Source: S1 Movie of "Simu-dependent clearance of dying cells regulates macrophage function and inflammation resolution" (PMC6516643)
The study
The authors film macrophages (plasmatocytes) in living Drosophila embryos and test how dying cells affect their behaviour. One tool is the simu mutant, which lacks Six-microns-under, a receptor that phagocytes use to recognise and clear apoptotic cells.

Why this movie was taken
It follows macrophages during normal development, without wounding, from late stage 12 onwards. Left panel: control embryo (w;;crq-GAL4,UAS-GFP). Right panel: simu mutant (w;simu2;crq-GAL4,UAS-GFP). GFP, shown in grey, labels the macrophages; it fills the cytoplasm and is excluded from phagosomes, which appear as dark round vacuoles. The view is of the ventral side, with the ventral midline running roughly top to bottom; which end is anterior is not stated for this movie. Images are likely maximum projections of z-stacks between the epithelium and the developing nerve cord. The printed clock runs from 0 to 90 min over 46 frames, so about 2 min per frame. Scale bar 20 µm.

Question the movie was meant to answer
How are macrophages distributed and how do they move in this region over time, and do the control and simu mutant embryos differ?

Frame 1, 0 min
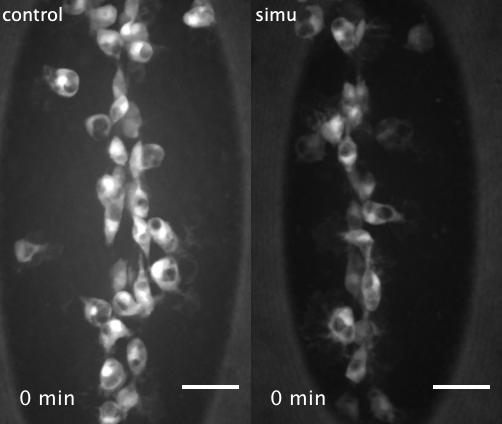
The macrophages here are *Drosophila* embryonic plasmatocytes, which are both migrating immune cells and the main scavengers of dying cells. From other work, they arise in the head mesoderm and spread along set routes, including the ventral midline between epidermis and nerve cord, guided by growth-factor-like Pvf ligands (PMC5300050). From there they later move out laterally. On the way they engulf apoptotic cells, which early on come largely from the epidermis at segment boundaries and later mostly from the nerve cord (PMC7428013). Simu helps them recognise and clear these corpses, so its loss should leave uncleared dying cells in their path. The comparison asks whether that burden changes where macrophages settle and how they move.

At late stage 12, macrophages in both embryos are still lined up along the midline, with only a few lateral cells. Many are spindle-shaped and touch end to end, as expected for cells in a narrow channel, while cells at the edge of the file spread thin, faint protrusions sideways. Control cells hold round GFP-free vacuoles, probably phagosomes with engulfed corpses, so clearance is already under way. Some simu cells also have vacuoles, so the mutation has probably not abolished uptake. The simu midline seems to hold fewer macrophages, but one frame of one embryo, with dimmer GFP, cannot establish a difference.

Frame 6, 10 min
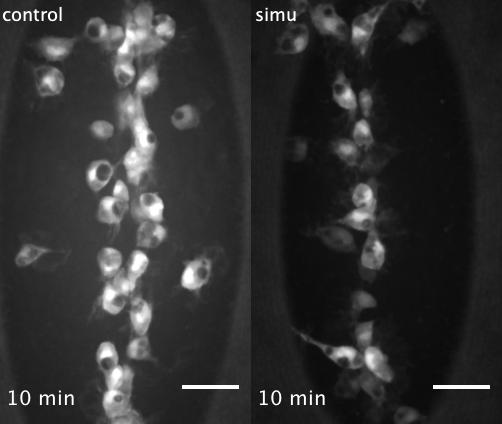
Macrophages are starting to leave the midline file in the control embryo, while most keep shuffling along it. One vacuole-laden cell at the file's edge moves about 11 µm sideways, mostly between 2 and 8 min, and a dimmer cell further along the midline leaves toward the same side. The first keeps its large vacuole throughout, so carrying a probable corpse does not stop it crawling. An isolated cell on the opposite side barely moves yet keeps a thin process pointed at the midline, showing that protrusion alone does not mean travel.

The simu macrophages are also motile. One grows a long lateral arm from about 4 min, but its body slides along the midline and stays near it, so the arm probably explores or pulls without yet gaining enough traction to carry the cell outward. Vacuoles persist in several simu cells. So far control cells make the clearer lateral exits, but these few cells cannot show that loss of Simu slows dispersal.

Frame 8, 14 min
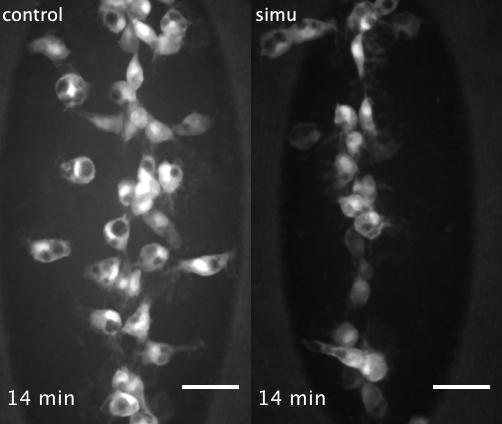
Lateral traffic in the control embryo now runs both ways, so dispersal looks less like a one-way exit than repeated crawling between the midline and the sides. A vacuole-laden macrophage spreads a faint sheet outward by 12 min, then its body follows about 6 µm in the next 2 min. This order fits actin-driven protrusion followed by adhesion and rear contraction, though none of those is labelled. A cell further along moves outward behind a long process. Meanwhile two lateral cells with vacuoles move inward. One is the isolated cell I described as barely moving: its process preceded travel toward the midline, so it was probably a slow start rather than a futile protrusion.

In the simu embryo, the long-armed cell shortens its arm and settles against a midline neighbour, supporting exploration without a lateral exit. Near one end of the field, however, two simu macrophages shift outward by roughly 6–8 µm, so loss of Simu has not abolished lateral migration. Most others still rearrange within the file.

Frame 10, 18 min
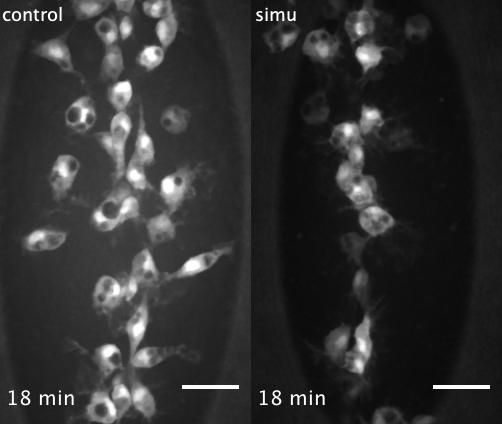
Macrophages in both embryos keep changing direction, so net dispersal still lags behind their crawling. In the control, a lateral cell packed with vacuoles travels about 10 µm alongside the midline, faster in the first 2 min, so its probable corpse load is no brake. A transverse group at the midline withdraws its sideways arm and re-forms as spindle cells along the file. Nearby, a vacuolated cell fans a lamella outward while its body moves only slightly, probably an exit attempt at the protrusion stage.

In the simu embryo, a dim lateral cell also covers roughly 10 µm, showing that losing Simu does not prevent rapid crawling in every cell. Two elongated lateral cells in contact round up and part, the inner one shifting back toward the midline. This resembles the contact repulsion known in these macrophages, though random turning could explain it. The long-armed simu cell goes on losing its lateral arm, while the midline neighbour it presses against stretches a process along the file. Several contain multiple vacuoles, further evidence that uptake persists.

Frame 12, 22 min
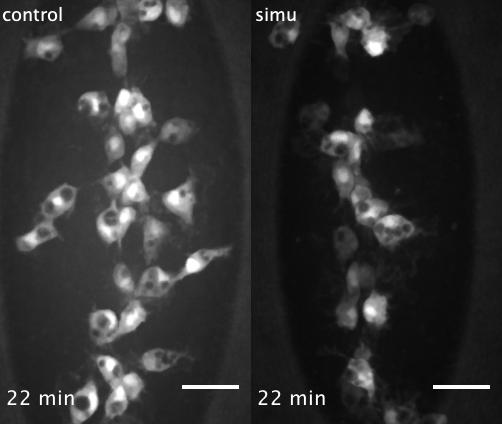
Macrophages in both embryos keep trading places between midline and sides. In the control, a vacuolated cell with an outward arm holds still until 20 min. By 22 min its body has moved about 6 µm into the arm as the arm shortens, again fitting protrusion followed by rear retraction. The cell fanning a lamella outward becomes triangular but barely gains lateral ground, so its exit attempt has not yet succeeded. Two vacuole-laden lateral cells meet, mainly because one crawls about 10 µm toward the other; contact repulsion would predict later separation. Several midline spindles shorten into compact clumps, so the file remains fluid.

In the simu embryo, a multi-vacuolated cell shifts about 6 µm outward behind fine protrusions while still touching its midline neighbours. Another lateral cell probably rejoins the midline. A midline trio splits, two cells travelling roughly 10 µm along the file. Simu-deficient cells can therefore make substantial moves, though these examples cannot establish equal average speeds.

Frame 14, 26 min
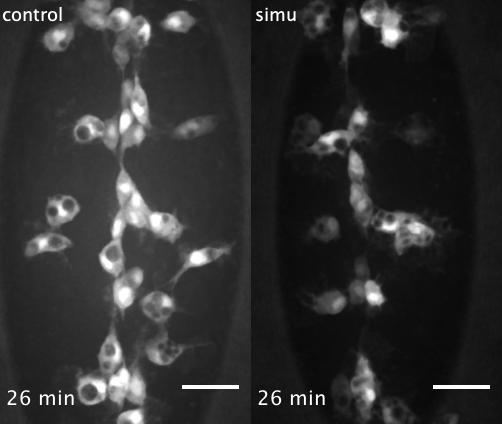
Macrophages in the control midline now lengthen again after clumping, joining as spindles through long, thin processes, so the file probably re-forms as its cells find neighbours or a shared track. The lamella-fanning cell abandons its exit: its outward sheet collapses, and it ends up pressed against the file about 10 µm away. A dimmer cell detaches and crawls about 6 µm outward, mostly by 24 min. The two vacuole-laden lateral cells that met lose contact by 24 min, but their centres do not move apart, only weak support for contact repulsion. A vacuolated macrophage also slips free of an elongated neighbour, which keeps its trailing process and hardly moves.

In the simu embryo, outward movement is more evident. Two multi-vacuolated cells advance about 6 µm together, still linked to the file, and two dimmer cells on the opposite side move outward 6–9 µm. Another vacuolated cell travels over 10 µm inward. Simu loss thus still permits lateral dispersal and the same two-way traffic.

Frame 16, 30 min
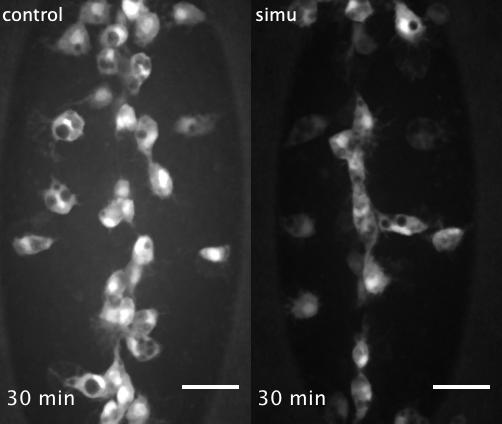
Contacts between macrophages may now be helping to loosen the file. In the control, the lamella-fanning cell that had fallen back against the file reaches out again and meets a lateral spindle by 28 min. By 30 min the spindle has withdrawn its processes and shifted slightly outward, while the vacuolated cell has crawled about 7 µm back to the midline. This is the clearest sequence so far resembling contact repulsion, though one encounter could be chance. The two lateral vacuole-laden cells also draw apart by 30 min, strengthening my earlier weak case. Elsewhere the re-formed control file breaks into clumps: one cell with a large vacuole exits about 7 µm, while two vacuolated cells rejoin the midline, one of them the cell that had moved into its outward arm.

In the simu embryo, the outer of the two linked multi-vacuolated cells travels about 11 µm and detaches; the inner stays tethered to the file. Two lateral cells on the opposite side move about 10 µm outward. Dispersal thus advances without Simu, even as the central file stays joined. The simu lateral cells now sit at levels about 30–35 µm apart, two of them occupied on both sides, which resembles the repeated rib-like routes known from normal dispersal (PMC5300050).

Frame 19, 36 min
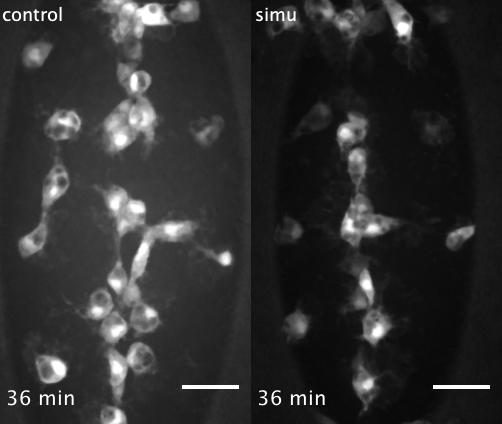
Lateral dispersal advances most clearly in the control, where two macrophages make sustained exits. A cell with a large vacuole, near one end of the field, first stretches a process outward while still touching the midline. Between 32 and 34 min its body lets go, and by 36 min it has crawled about 15 µm and rounded up, the corpse probably still aboard. A second cell near the other end moves about 16 µm outward more steadily. The remaining control file divides: two groups link through thin processes, then part by 36 min, while a tight cluster loosens into vacuolated cells.

Two lateral control macrophages reorient, link end to end by 34 min and stay linked, so contact does not always produce prompt repulsion. Another travels about 18 µm, mostly by 34 min, then spreads sideways against a midline spindle.

In the simu embryo, the tethered multi-vacuolated cell falls back about 10 µm despite extending a fine outward process, so its exit fails for now. The file I called joined is breaking into groups, while a midline cell still travels roughly 11 µm.

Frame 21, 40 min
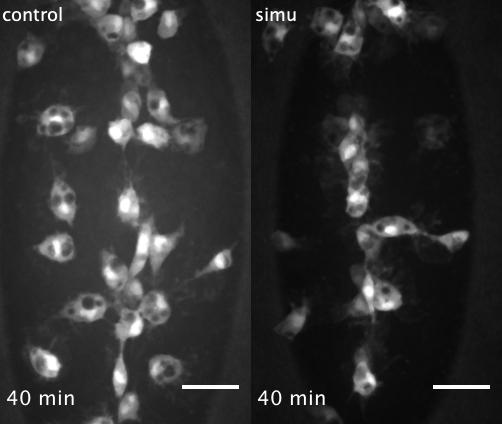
Macrophages in the control keep leaving the midline, while those in the simu embryo mostly regroup along it. One vacuolated control cell lets go of a midline spindle and moves about 9 µm outward, mostly by 38 min. Another first pushes out an outward process, then its body follows about 5 µm. A tight clump spreads sideways into separate cells, and a dim one detaches laterally. Traffic still runs both ways: the cell with the outward arm draws back against its spindle neighbour. The two linked lateral cells also lose contact, but their centres end slightly closer, so this does not support repulsion.

In the simu embryo, a dim lateral cell returns to the file, and a vacuolated cell crawls about 10 µm along it to join neighbours. One multi-vacuolated cell, probably the one that fell back, now bridges to a lateral macrophage through thin processes while its body shifts about 5 µm outward. Simu-deficient cells can therefore still find distant partners; the weaker net dispersal over 4 min could be chance.

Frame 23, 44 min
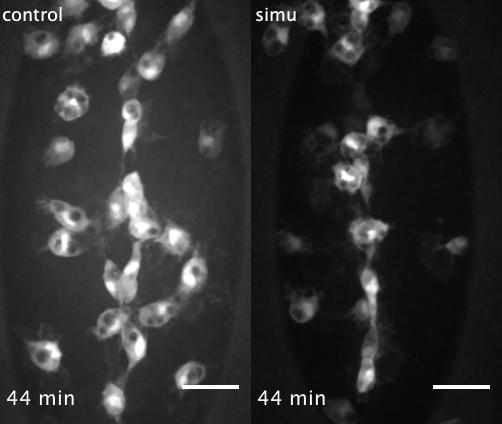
Macrophages in both embryos mostly turn back toward one another and the midline. In the control, inward processes precede body movement: a lateral vacuolated cell has a process reaching the midline by 42 min, then its body follows about 9 µm. The lateral spindle likewise links to a vacuolated cell and crawls over 10 µm inward, fitting adhesion and contraction along the process. One cell of the transverse group slips back into the file as a spindle, while its dim neighbour continues about 8 µm outward and a vacuolated cell near one end exits about 9 µm. The two lateral cells that had parted touch again, further evidence against lasting repulsion.

In the simu embryo, the bridge breaks by 42 min and its multi-vacuolated cell returns about 9 µm to the midline, mostly afterwards. Retraction after contact fits repulsion, but its lateral partner hardly moves. Cells farther along re-form a spindle file, while the upper column loosens into rounder cells, one apparently moving outward. Losing Simu has not stopped such reorganisation.

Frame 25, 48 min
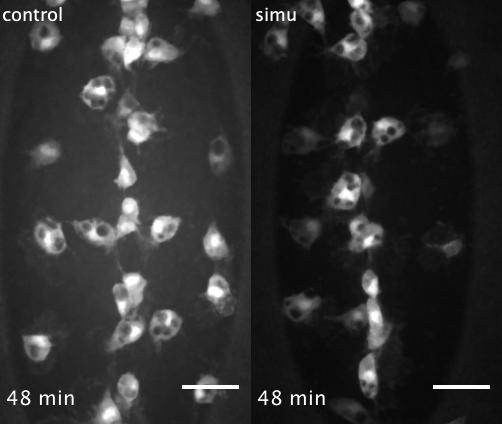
Control macrophages now disperse again, several of them by letting go of neighbours. On one side, two vacuolated cells near the file crawl outward about 8 and 14 µm, breaking the contact between them by 46 min. A third keeps its link to a multi-vacuolated partner until 46 min, with a faint sheet already spread outward; by 48 min the link has broken and the cell has moved roughly 10 µm in total, while its partner stays nearby. On the other side, the re-touching lateral pair press together at 46 min, then split: one reaches the midline, about 11 µm inward, and the other shifts outward. That fits contact repulsion, so I judged this pair too firmly at 44 min. Inward traffic continues too, with a vacuole-packed cell crawling about 10 µm toward the file.

Simu macrophages move less overall. One touching pair separates, and dim lateral cells shift 6–7 µm, one outward and one inward. A cell beside the file grows a long lateral process without leaving, so exploration persists with little net exit.

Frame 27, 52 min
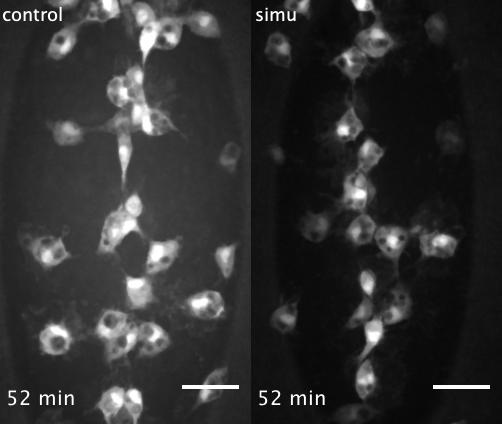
Control macrophages now mostly reverse and regroup at the midline, so the last burst of dispersal does not persist. A vacuole-packed cell and a two-vacuole cell each crawl about 7 µm inward and press against the file. A dim lateral cell advances about 10 µm, by 52 min linked to the midline through a thin process, so contact can accompany attraction or adhesion as well as repulsion. Elsewhere midline cells keep their processes around a dark oval gap. Cell bodies have seldom covered this spot since the start, and similar cell-poor spots recur about 35 µm apart along the file, so it is probably a repeated tissue feature, perhaps an obstacle or attachment, that steers them.

Simu macrophages show the clearer exits this time. One vacuolated midline cell moves about 8 µm outward while a lateral cell spreads inward toward it; a second emerges beside the lower file, and several lateral cells move 8–10 µm outward. The long lateral arm shortens without an exit. Farther along, a touching pair staggers into a re-formed midline chain. The contrast at 48 min has reversed, so such short intervals say little about genotype.

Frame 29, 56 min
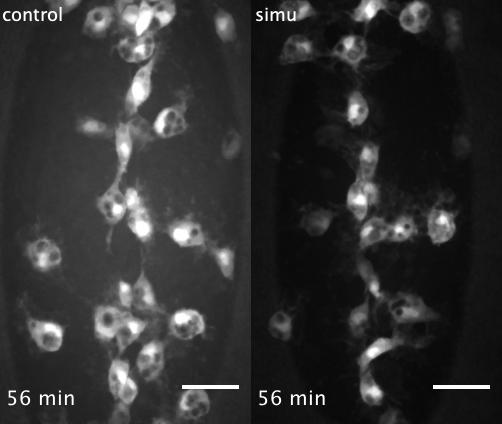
Macrophages in both embryos keep exchanging between file and sides, and vacuole-laden cells make some of the longest journeys. In the control, the dim cell linked to the midline by a thin process draws its body about 8 µm inward, mostly by 54 min, fitting traction along an anchored process. A multi-vacuolated cell travels about 16 µm along the midline, a probable corpse load notwithstanding. One vacuolated cell leaves the oval gap and crawls about 11 µm toward a lateral neighbour, while another exits behind an outward process. Yet thin processes still border both sides of the gap as its cells change, strengthening the case for a fixed tissue structure. Two other vacuolated cells move inward.

In the simu embryo, a multi-vacuolated cell makes a sustained exit of about 16 µm, matching the longest control movements here. A lateral cell moves about 7 µm inward and links to the file. Lower down, a vacuolated cell advances about 5 µm behind a spreading sheet, while a midline spindle bends an arm outward beneath it. Simu loss therefore does not prevent fast travel, even in cells already holding vacuoles.

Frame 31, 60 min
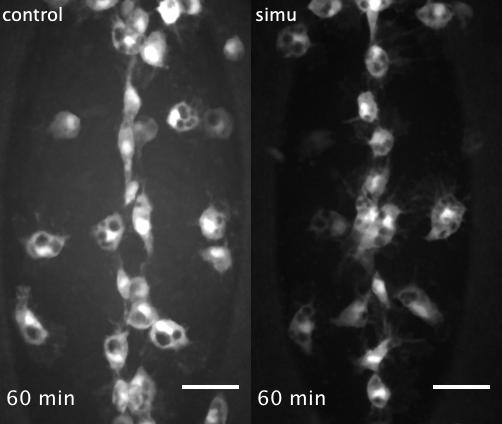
Macrophages in the control reverse and re-pair, and their encounters end differently. The dim cell that had pulled toward the midline turns back, loses its thin link and moves about 9 µm outward, mostly after 58 min. That fits contact repulsion. By contrast, the vacuolated cell that left the oval gap reaches its lateral neighbour and stays close. A multi-vacuolated cell crawls about 7 µm inward, meets a midline cell by 58 min and remains attached. The gap persists, newly bordered by a different macrophage's process, supporting a fixed structure that cells grip or skirt. Farther out, a vacuolated cell's body follows its outward process by about 6 µm.

In the simu embryo, cells mostly consolidate the file. A multi-vacuolated cell returns about 9 µm to the midline and links to a spindle, and a vacuolated cell folds back into a cluster. The bent midline arm shortens without an exit, while a lateral cell crawls about 8 µm inward. The earlier long-distance emigrant, however, appears to stay lateral, so the inward drift is not universal.

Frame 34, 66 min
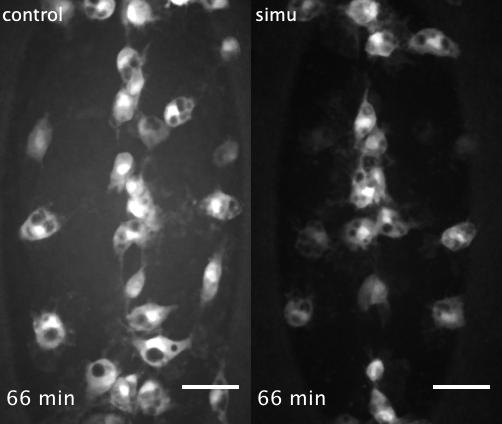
Macrophages in both embryos show separation after contact, fitting contact repulsion. In the control, the cell that had stayed close to its lateral neighbour now parts from it: the neighbour withdraws an inward process, and the two move about 7 µm each in opposite directions along the embryo's length, so that encounter probably ended in delayed repulsion. In the simu embryo, a lateral multi-vacuolated cell links to the midline cluster by thin processes at 62 min, loses them by 64 min, then compacts and retreats about 8 µm, partly outward.

A control cell with large vacuoles stretches an arm, a small vacuole at its base, nearly to a lateral cell by 64 min, then shortens it without exiting. Another vacuolated cell moves about 10 µm along and away from the file. The oval gap loses its outline for a time, then is bordered again in nearly the same place by different cells, which supports a fixed structure there.

In the simu embryo, the earlier long-distance emigrant stays lateral and one lateral cell continues about 10 µm outward, while others tighten into separate midline groups, so Simu loss leaves both behaviours intact.

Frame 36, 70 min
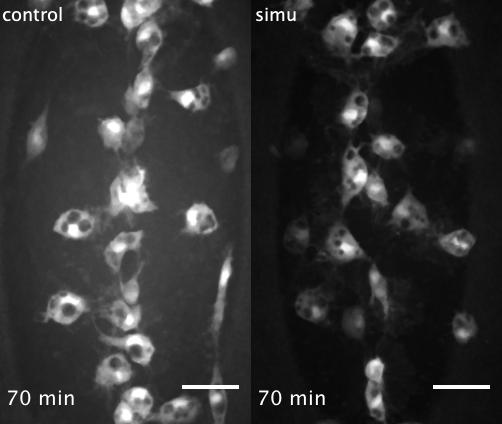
Lateral macrophages now converge on the midline in the control, while the midline groups loosen in the simu embryo. In the control, a vacuole-laden cell crawls about 13 µm inward at a steady pace, and another about 10 µm, mostly after 68 min, so probable corpses still do not stop them. The cell that failed to exit reverses polarity: its arm is gone by 68 min as a process grows on the opposite side, and its body follows by about 7 µm. A midline cell reaches almost to a lateral neighbour at 68 min, then its cluster compacts. That resembles repulsion, but the neighbour does not retreat. A lateral spindle stretches from about 17 to 27 µm and links to another through a thin tip. The oval gap keeps its borders, further support for a fixed structure.

In the simu embryo, two vacuolated cells leave the file on opposite sides, each about 8 µm, one meeting a lateral cell's fine processes. A dim cell probably parts from an overlapping spindle. Without Simu, midline groups can still break up quickly.

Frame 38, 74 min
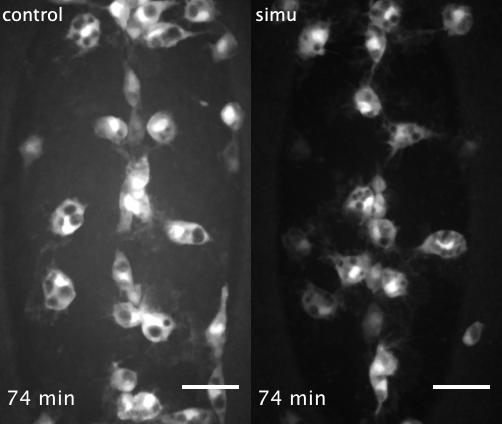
Control macrophages now resume leaving the midline, mostly after contacts break. A vacuolated cell with a process pointed at the file loses it and crawls about 15 µm outward, fitting contact repulsion. A small GFP-filled fragment is left where that process had ended, then lies about 10 µm farther out at 74 min, still behind the cell: probably a process tip torn off, or dragged on a thread. A second cell lets go of its file partner by 72 min, shifts outward about 6 µm, then sends a process farther out. The long lateral spindle instead keeps its partner: its rear end draws in by about 11 µm and the cell as a whole slides about 12 µm toward the link, suggesting traction along an anchored process. The oval gap loses its border by 72 min as its upper cell slides to one side, but no cell settles over its centre, so a fixed feature remains likely.

In the simu embryo, the vacuolated cell that met a lateral neighbour falls back about 10 µm to the midline. The neighbour follows slightly instead of retreating, so any repulsion is one-sided. Two other vacuolated simu cells move 8–10 µm outward, so Simu loss still permits exits.

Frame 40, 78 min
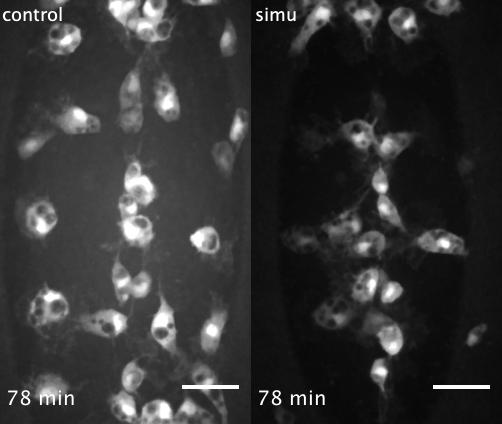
Control macrophages keep leaving the file, mostly as contacts break. The cell with one large vacuole still trails fine processes toward the midline cluster at 76 min. By 78 min it has dropped them, moved about 7 µm outward and rounded up, fitting rear release. A vacuolated lower pair parts by 76 min; one then crawls about 7 µm outward behind a long process, but the other barely shifts and elongates along the midline, so any repulsion is unequal. Another vacuolated cell exits steadily by about 12 µm, while the midline cluster loosens into a staggered chain.

Simu macrophages mainly rearrange along the file. An upper midline cell releases its spindle neighbour by 76 min and travels about 11 µm to touch another vacuolated cell. A lower pair splits after 76 min. A multi-vacuolated cell shifts about 9–11 µm outward and along, apparently keeping a thin process to the file, while another moves about 7 µm inward. Detachment and re-pairing thus persist without Simu, though this interval's clearest exits are in the control.

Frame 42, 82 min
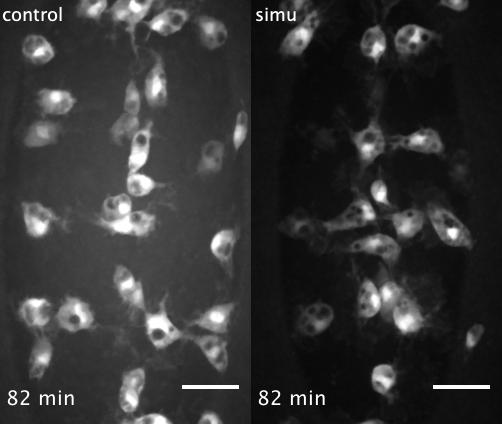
Both embryos show macrophages moving outward without losing touch, through thin processes that may guide or anchor them. In the control, a vacuolated cell crawls steadily about 11 µm outward, leaving a fine strand toward the file. It closes on a lateral cell that shifts about 4 µm farther out; the newcomer does not turn back, so repulsion here is at most one-sided. Across the midline, a cell with a large vacuole stays put but grows multiple arms, which by 82 min reach two lateral cells, one having crawled about 10 µm. The tight midline cluster stretches into a chain as one cell moves about 9 µm along it.

In the simu embryo, an upper pair holds contact until 80 min, then one vacuolated cell slides outward, about 10 µm overall, still bridged by thin processes. A midline spindle leaves its partner, travels about 9 µm toward a lateral cell and rounds up. The multi-vacuolated cell that had moved outward falls back, reversing that exit, while lower cells tighten. Making and breaking long contacts thus does not require Simu.

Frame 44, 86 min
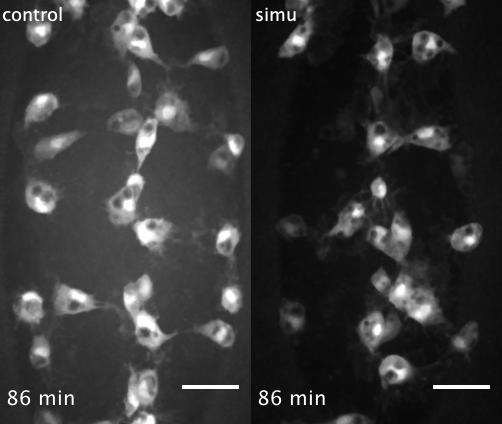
Macrophage contacts resolve unevenly in both embryos. In the control, the multi-armed cell loses its link to one lateral partner, which retreats about 9 µm, mostly after 84 min, fitting contact repulsion. The other withdraws slightly but still points a process back at it. Across the midline, the newcomer that had approached a lateral cell turns round: it elongates toward the file by 84 min, then becomes triangular as its strand becomes a stout process. I was too quick to say it does not turn back, though its body has hardly moved. The midline chain swaps partners: a vacuolated pair parts as one member joins the cell above.

In the simu embryo, the upper pair stays bridged through sturdier processes. Two lateral cells move outward 7–8 µm, one rounding up, while a multi-vacuolated cell withdraws its outward process and packs against a midline neighbour. A lower-cluster cell slides about 11 µm along the file. Simu loss permits attachment and release, but many cells remain near the midline.

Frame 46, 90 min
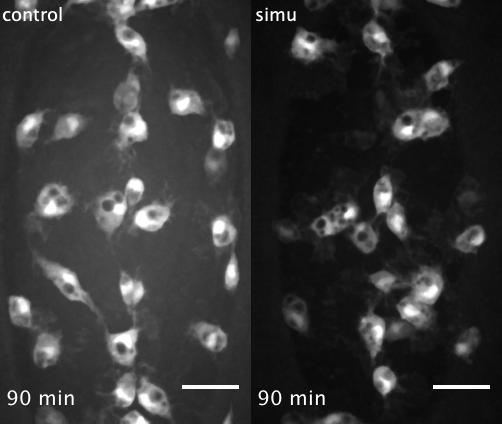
By the end, macrophages in both embryos have spread from the starting file to the midline and both sides, and their contacts still resolve either way. In the control, an upper lateral cell loses its link to a midline cell and retreats about 9 µm, mostly by 88 min, fitting contact repulsion. A midline spindle detaches after 88 min and compacts. The cell that had turned round instead stretches into a two-ended spindle linked to a midline macrophage; its body shifts along the midline rather than inward, so traction may be balanced.

In the simu embryo, the inner bridged cell advances about 10 µm outward, mostly by 88 min, until it presses against its partner, suggesting pulling along their contact. A vacuole-laden cell lengthens outward while a touching midline pair separates.

Simu loss therefore leaves uptake, migration and two-way dispersal possible. Lateral rows look fuller in the control, with roughly 60% of its visible cells now off the midline against about 45% in simu. But these are one embryo each, and although the visible simu cells began sparser they are now about as numerous as the control's, so the movie cannot establish a difference in dispersal or average speed.

